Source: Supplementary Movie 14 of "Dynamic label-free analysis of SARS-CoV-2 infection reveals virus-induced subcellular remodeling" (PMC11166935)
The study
The authors film living cultured cells for up to two days by holotomographic microscopy, which maps refractive index without dyes, and use machine learning to find organelles and follow them during infection. Uninfected cells are among the controls.

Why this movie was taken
It is one of four representative movies of U2OS cells (human line) expressing ACE2 and infected with the Omicron BA.1 variant ("U2OS O" in the frame). Right: refractive index in grey, brighter meaning higher. Left: the same field with computed masks, not fluorescent stains: nuclei cyan, nucleoli magenta, mitochondria red, lipid droplets green; white lines are apparently the cell segmentation outlines. Images are maximum projections over about 8 µm in z. The printed clock runs from 00h00min to 32h00min; imaging is said to begin about 3 h after virus addition, and whether the clock counts from there is not stated. Analysis was every 12 min; the interval between movie frames is not stated. Scale bar 20 µm.

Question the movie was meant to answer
Do the cells and their nuclei, nucleoli, mitochondria and lipid droplets change in shape, size, number or position during Omicron infection, and if so when?

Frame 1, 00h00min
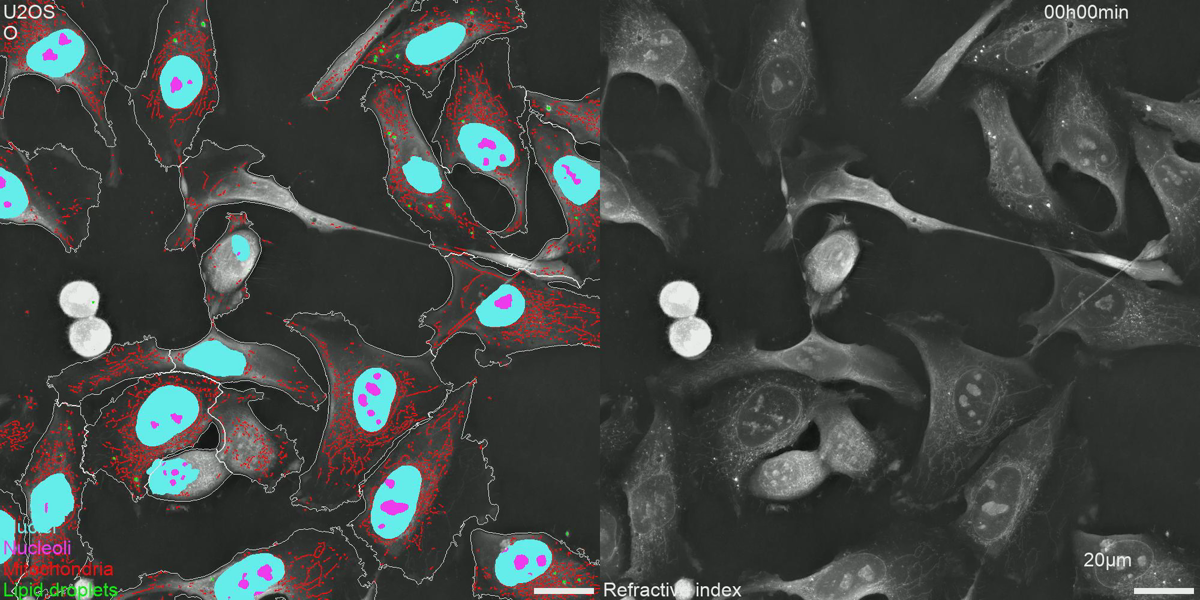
These U2OS cells are still working as separate, adherent cells, with no clear infection damage yet. ACE2 on their surface lets the Omicron spike bind and the virus enter. From other work, the viral RNA is then translated and copied in the cytoplasm on remodelled ER membranes, drawing on the host's ribosomes, lipids and energy, and spike reaching the surface can fuse neighbours into syncytia. The movie asks whether this burden shows in the organelles. Refractive index tracks dry mass, so protein- and RNA-dense nucleoli, where ribosomes are assembled, stand out within the nucleus, and lipid droplets appear as bright points.

Most cells are flat and well spread, with a single smooth oval nucleus holding one to several compact nucleoli. Thread-like mitochondria extend from around the nucleus into the periphery, and lipid droplets are few, all consistent with healthy metabolism. If virus was added about 3 h earlier, some cells may already be infected, but nothing here identifies which.

The exceptions are a few thick, dense cells, where sparse mitochondrial masks probably reflect poor detection through the thickness, and two touching, very dense spheres. Those could be daughters of a recent division or dying, detaching cells; whether they respread will tell.

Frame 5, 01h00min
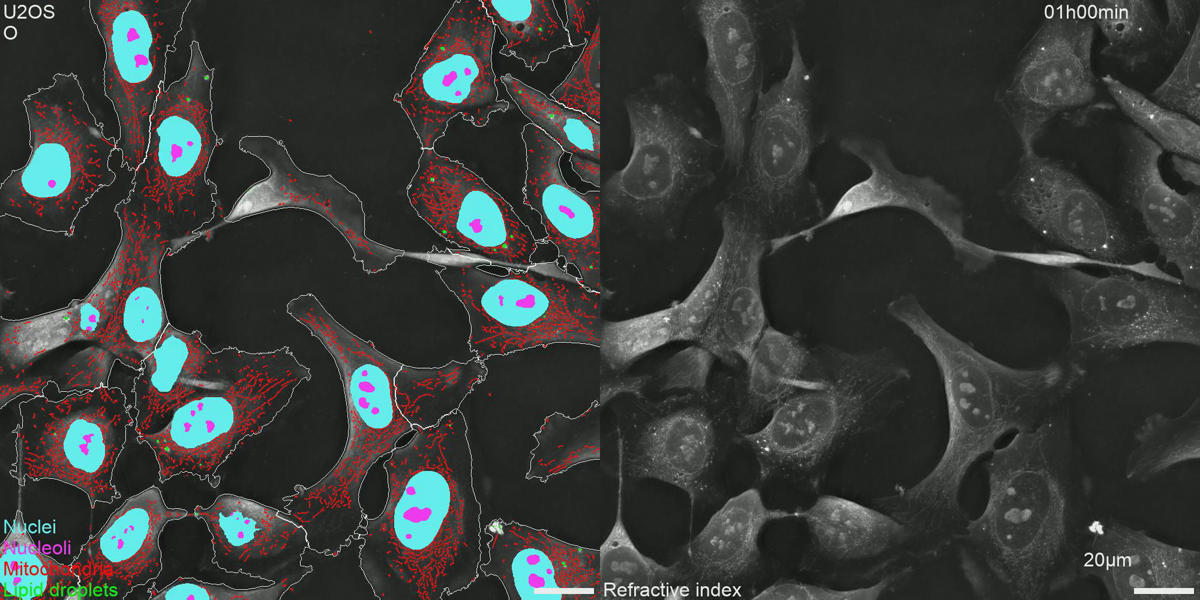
The population spends this hour migrating, respreading and apparently finishing divisions, all of which healthy cells do, so infection is not yet imposing a visible programme. The two dense spheres are gone, and a thick but adherent, spreading cell occupies their place, with nucleolus-like bodies now visible inside. This favours post-mitotic daughters reattaching over death, although only one can be followed with any confidence.

The two thick, touching cells below also look like sisters: they move apart and flatten but stay joined by a thin strand, probably a late cytokinetic bridge. Their nucleoli are already distinct, so ribosome production has probably resumed.

Elsewhere, cells shift by as much as a nuclear length. A central cell draws its broad sheet into a long arm while its nucleus barely moves, consistent with actin-driven protrusion and retraction. Nuclei remain single and oval, mitochondria thread-like and lipid droplets sparse. Nucleoli missing from some masks but visible by refractive index are detection gaps. Any viral replication under way is still hidden at this scale.

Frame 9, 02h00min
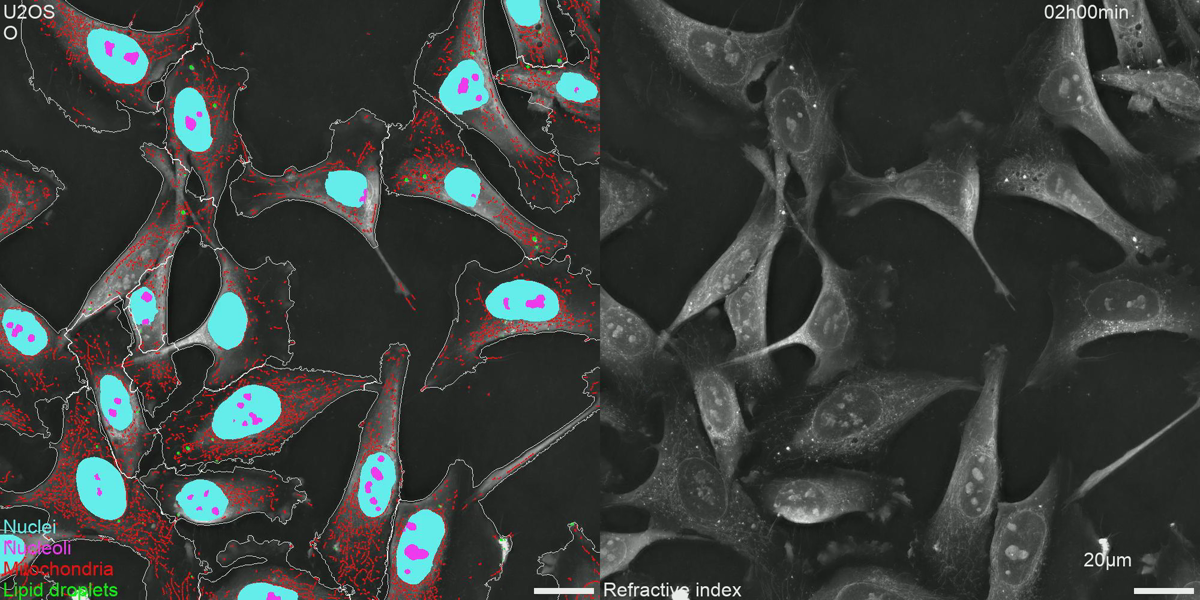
Migration dominates this hour: cells shorten, re-elongate and move past one another, while their organelles keep the organisation of healthy cells. The long-armed cell first draws in its arm, then becomes a slender spindle. Its nucleus now travels more than its own length, carrying its set of nucleoli along. Actomyosin contraction and release of old adhesions probably drive this. Its neighbour with several nucleoli rounds up and then extends a pointed process; its mitochondria line up along the long axis, as expected for organelles carried on microtubules.

The thick cell in the upper middle spreads into a fan, trailing a thin tail. As it thins, its refractive index signal falls and its nucleus becomes detectable, so this is flattening rather than demonstrable loss of mass.

The bridge between the presumed sisters is gone, but their movement prevents confirming abscission. Crowded cells to the left separate around an open gap, arguing against fusion there. Lipid droplets remain sparse, so no infection phenotype is evident yet.

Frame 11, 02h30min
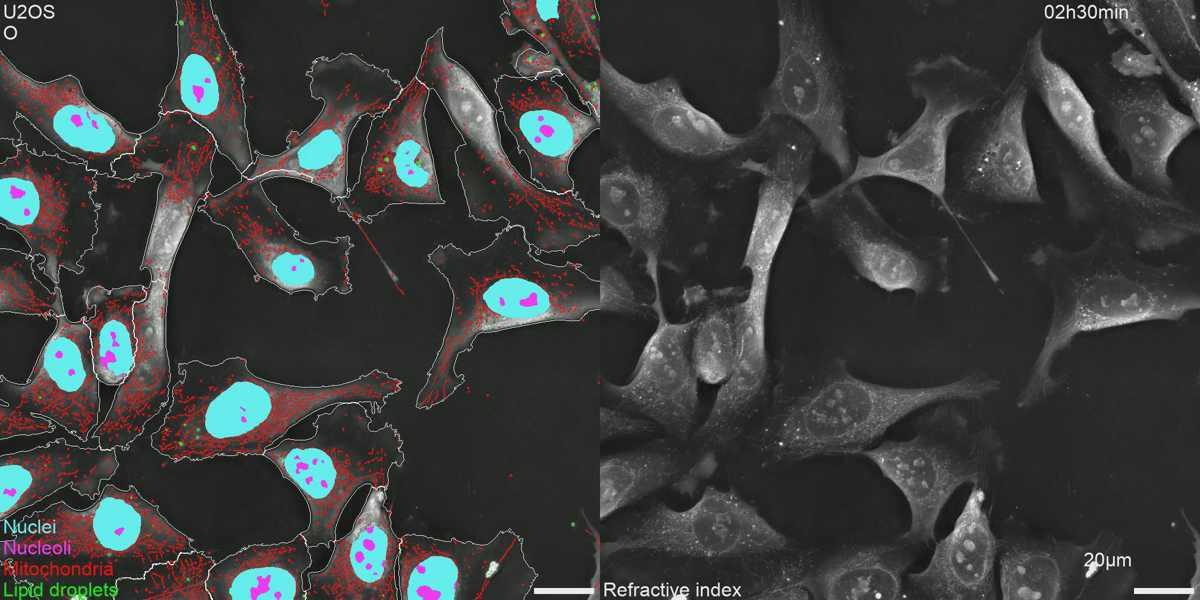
These cells are still polarising and crawling as separate units, with the cytoskeleton driving most of the change and no sign of infection. In the crowded group on the left, the outermost cell has released the thick arm that held it to its neighbours. It moves outward, widening the gap, with dense cytoplasm heaped beside its nucleus. Two neighbours now lie end to end as a narrow column. Their nuclear masks vanish, but nucleolus-like bodies remain visible, so thickness has probably defeated detection. A boundary is still drawn between them, although their close contact makes fusion worth watching for.

The fan-shaped cell carries its nucleus forward while the tip of its thin tail barely moves, suggesting that old rear adhesions still hold. The multi-nucleolar spindle, if correctly followed, has done the opposite: its long process has shortened into a dense tip, as in actomyosin-driven retraction.

The broad central cell stays put; its loss of nucleolar masks probably reflects weaker contrast, since faint nucleoli remain. Mitochondria remain thread-like and lipid droplets sparse.

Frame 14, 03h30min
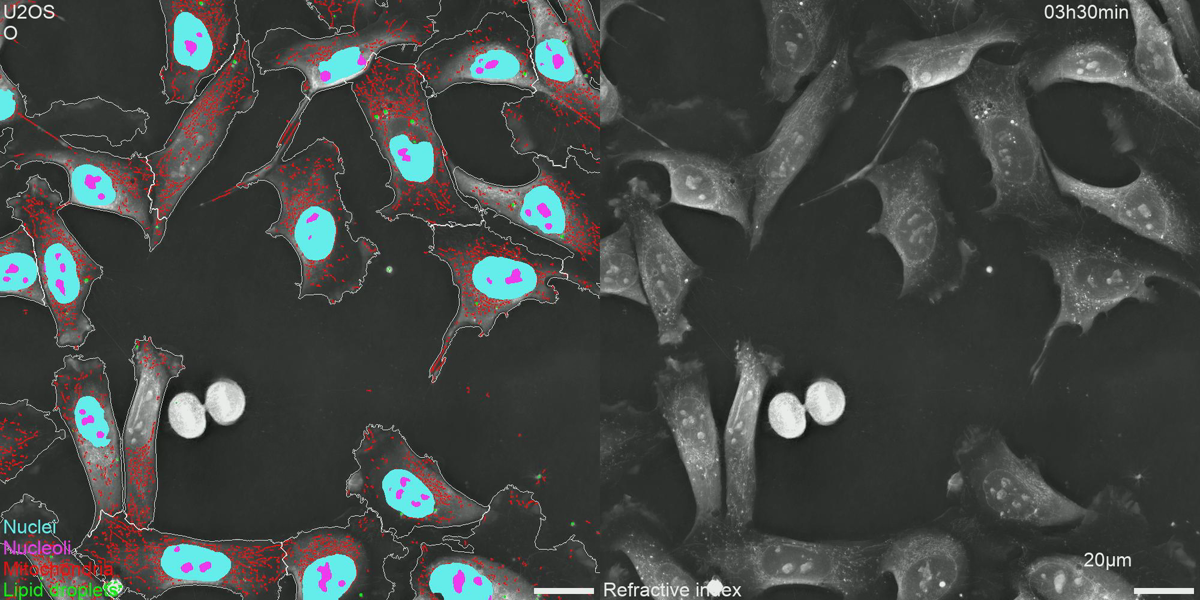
The broad central cell has most likely divided. It was still flat, with a large nucleus, visible nucleoli and its long arm, 30 minutes before two dense, touching spheres replaced it. This fits mitotic rounding, driven by cortical tension and adhesion loss, followed by cleavage, with the narrow junction as the probable midzone. The unseen steps must have been quick, so this is inferred; drifting, detached cells are the alternative. Their high signal partly reflects cytoplasm stacked into thickness. Respreading would confirm daughters, as for the pair at the start.

If it is division, this cell has not been blocked from mitosis, although whether it is infected is unknown.

The end-to-end column comes apart: the upper cell draws its tail away until a wide gap opens, ruling out fusion there. The fan-shaped cell releases its old tail and moves on, now trailing another thin strand. Mitochondria in the flat cells remain thread-like, nuclei single and lipid droplets few, so no infection phenotype has emerged.

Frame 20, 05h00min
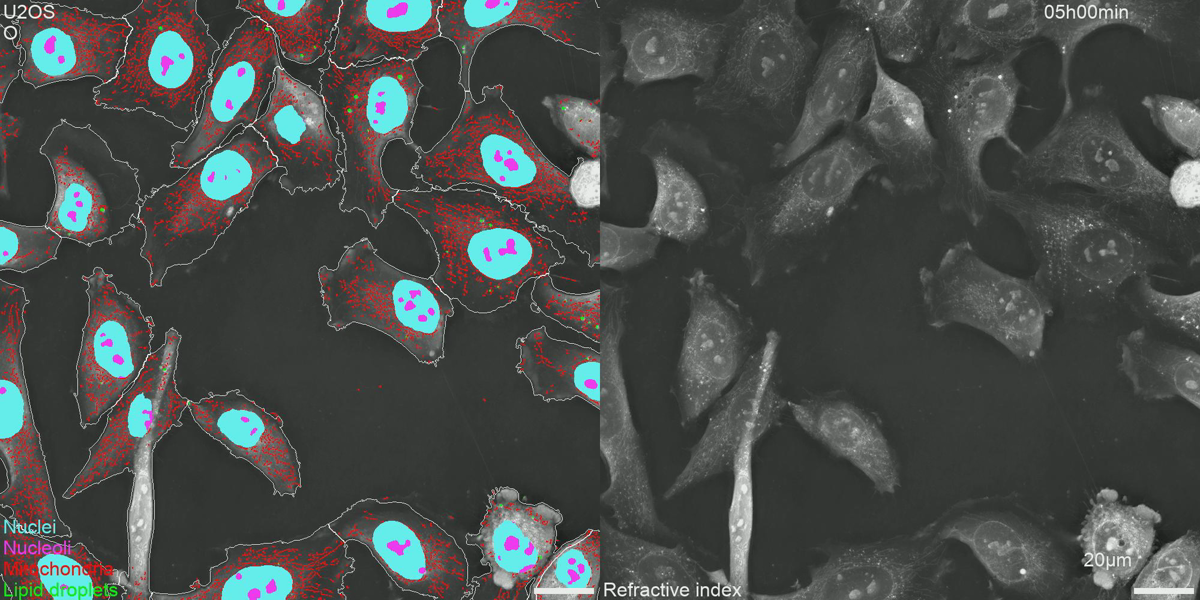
The respreading of both dense spheres now strongly supports division of the broad central cell. Within 30 minutes they have become adherent, elongating bodies joined by a narrowing neck; they then flatten, regain detectable nuclei and nucleoli, and finally separate. This fits mitotic exit: cortical tension relaxes, adhesions re-form, and ribosome production probably resumes. One daughter spreads beneath or over the thick spindle cell, which thins further; their overlap is not evidence of fusion.

The lower-right cell with several nucleoli shows a full migration cycle. It extends a broad leading edge while its nucleus barely advances, then moves its nucleus over 40 µm in about half an hour, trailing a thin tail, and finally frees it and respreads.

A dense cell with surface blebs and bright granules has appeared at the lower right. Apoptosis, infection damage, mitosis or poor attachment could each explain it. Elsewhere, mitochondria stay thread-like and lipid droplets few, so there is still no population-wide infection phenotype.

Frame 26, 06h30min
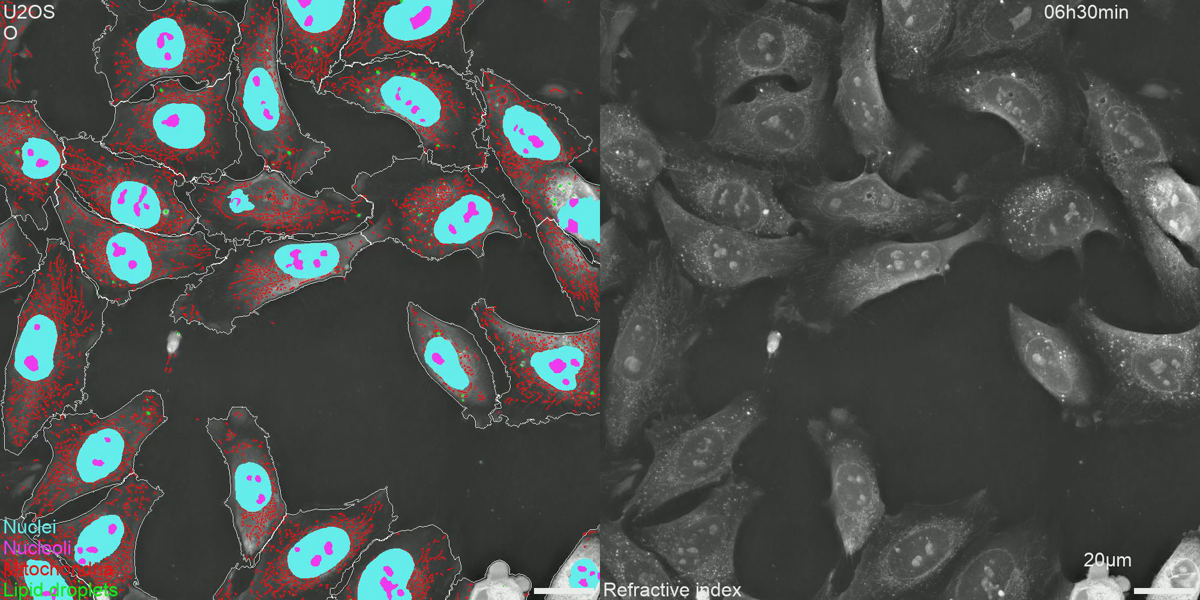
Migration still governs this population: cells crawl into the open gap from several sides and pack against neighbours while boundaries remain drawn between them, so contact here is not evidence of fusion. The central multi-nucleolar cell moves toward the left-hand group, carrying its nucleus roughly 40 µm in 90 minutes. A nearby cell stretches into a crescent between distant adhesions, thins its trailing arm, then draws it in, as expected of actomyosin pulling against a rear anchor.

The thick spindle, or the daughter overlapping it, leaves behind a dense fragment where the stationary tip had been, so adhesion there probably outlasted the tail's strength.

One flattening cell appears to have a shrunken, ragged nucleus, but refractive index still shows an oval nucleus and nucleolus: a masking failure rather than collapse. Mitochondria remain thread-like and lipid droplets sparse. The blebbing cell stays dense as it shifts largely out of view, leaving its cause unresolved.

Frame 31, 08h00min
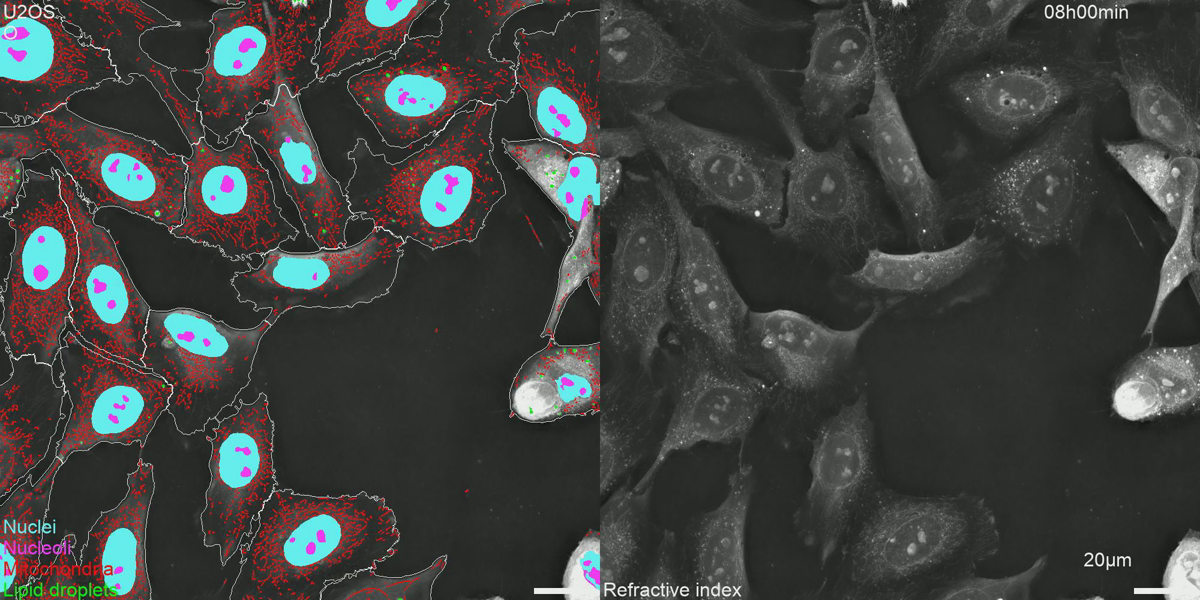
One cell has now crawled onto the dense fragment left by the earlier tail retraction. The fragment barely moves, so its new place beside the nucleus comes from the cell advancing over 40 µm in 90 minutes. Its signal drops once the cell covers it, which could mean engulfment and early breakdown, or simply spreading of the fragment beneath or on the cell; membrane enclosure is not resolved.

At the lower right, a small thick cell apparently rounds within 30 minutes into a dense sphere against its neighbour. A nucleus is masked inside it at 07h30 but not at 08h00. Mitotic entry or death both fit; a shared outline does not prove fusion, because overlap would give the same contour.

The formerly ragged nucleus is masked as a smooth oval again, confirming a detection failure. Mitochondrial masks look shorter near 07h30 but partly recover, too inconsistent to claim fragmentation. Lipid droplets remain sparse in flat cells, so no shared infection phenotype is evident.

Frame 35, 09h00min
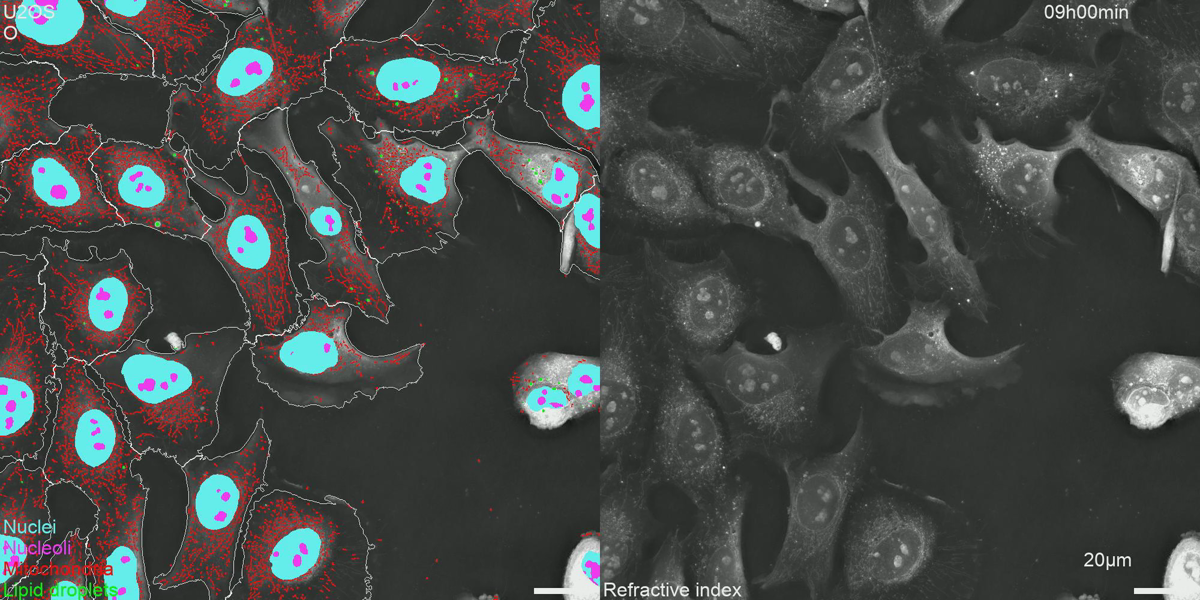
The cell that had crawled over the dense fragment has now moved off it, leaving the fragment almost where it was and bright again at the cell's edge. This makes engulfment and breakdown unlikely: the fragment was most likely only beneath or on the cell.

In the open gap, the crescent cell drives forward about 30 µm in an hour. Its body first thickens into a narrow arc, then spreads behind a broad, thin lamella with a concave rear, as expected of actin pushing the front while myosin draws in the back. The thick cell at the right loses its long process to the dense pair, leaving a short, dense stub.

The dense sphere is flattening, and a nucleus shows inside it again, which argues against death. With its neighbour it makes two nuclei in one outline, so overlap or fusion remain possible.

One cell's granules now crowd one side of its nucleus, perhaps because it is retracting. The slender cell's small nuclear mask leaves out a nucleolus-like body, suggesting incomplete masking. Mitochondria remain thread-like, with no shared infection phenotype.

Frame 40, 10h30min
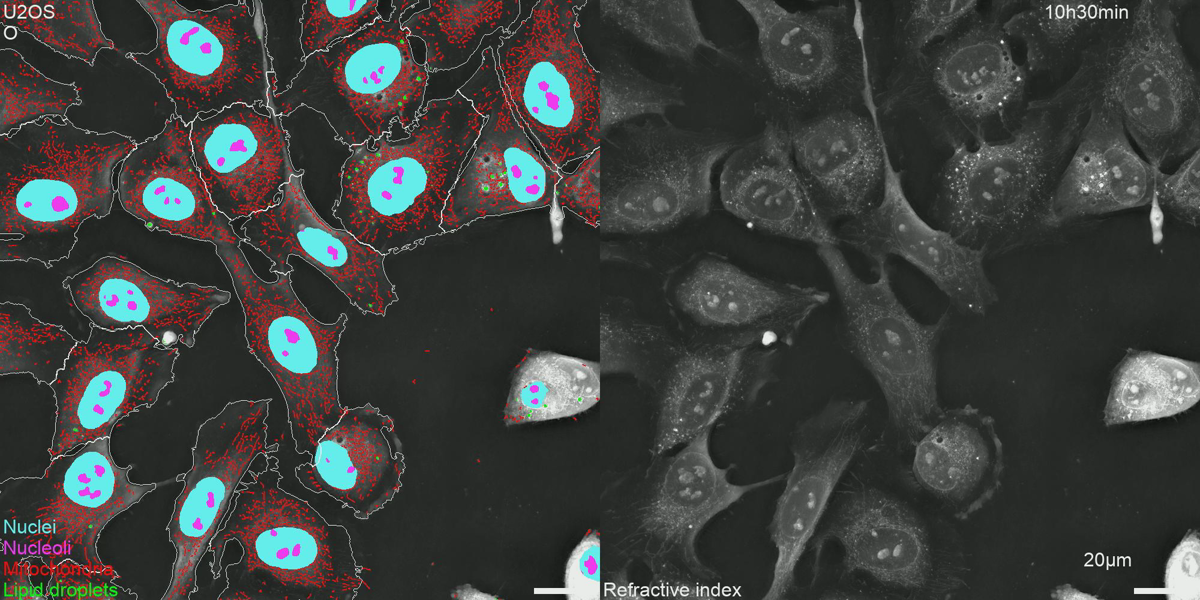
The cells keep invading open space by moving in succession, still behaving as separate, polarised units. The crescent cell narrows and advances, then loses polarity by 10h30 and becomes a thick disc ringed by a thin lamella. A neighbour follows into the vacated ground, its nucleus travelling well over its own length while its rear stretches into a tail still held by the group. The cell that left the fragment pulls away with mitochondria ahead of its nucleus, then frees its thinning tail. The slender cell's nucleus is masked normally again, confirming incomplete masking earlier.

Low-index, round vacuoles now stand out in the disc cell and at least two upper cells. They could be macropinosomes or swollen endosomes; infection-related vacuolation is possible but unproven. The granular cell has respread, yet its granules remain mostly on one side, so retraction alone does not explain them.

The dense pair now shares a smooth, angular outline, with fusion still unresolved. Nucleoli stay compact, mitochondria mostly thread-like.

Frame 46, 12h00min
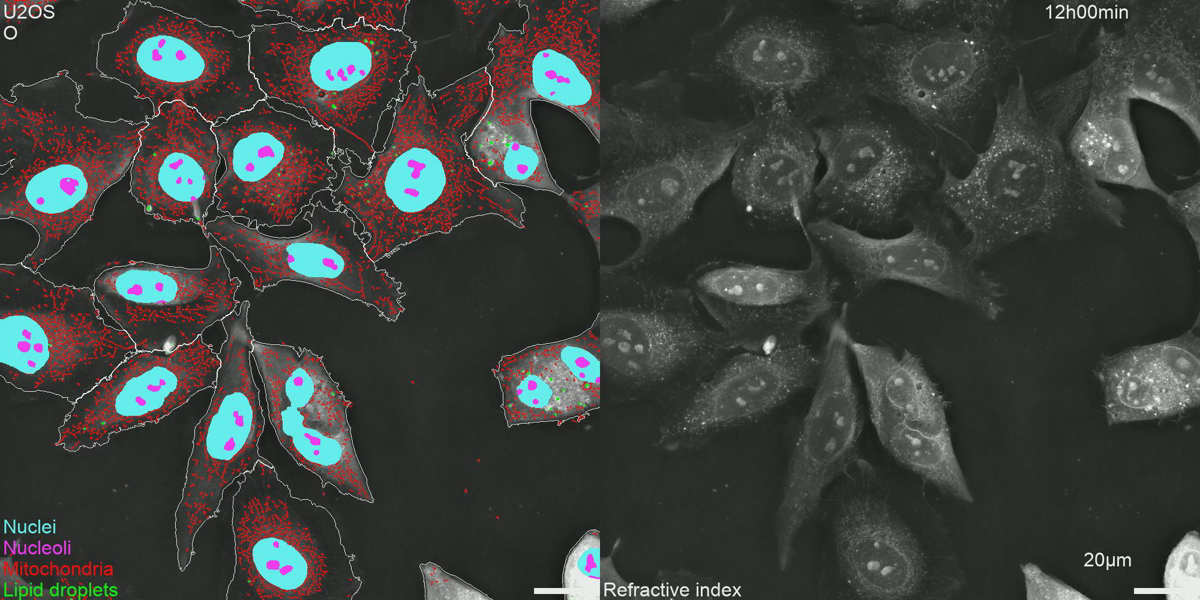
Two cells have come together as a possible syncytium, the strongest fusion candidate so far. The boundary between follower and disc cell is lost by 11h00, while their nuclei are still about 35 µm apart. Both nuclei then share one tapered outline and lie side by side from 11h30, almost touching, while the combined body moves and narrows as a unit. Spike-driven fusion would merge the cytoplasms and let microtubule motors gather the nuclei. However, one cell crawling over the other could look similar in projection, and no membrane opening is resolved. Their merged nuclear mask reflects close packing, since refractive index still shows two rounded nuclei.

The shared tail stays anchored to the upper group until 11h30, then frees and shortens, a typical rear release. The dense pair at the right now shows two clear nuclei as it flattens, still in one outline. A thick cell next to the large-nucleus granular one contracts around lipid droplets bunched beside its nucleus. Other cells keep separate boundaries, compact nucleoli, mostly thread-like mitochondria and few lipid droplets, so any fusion would be local rather than population-wide.

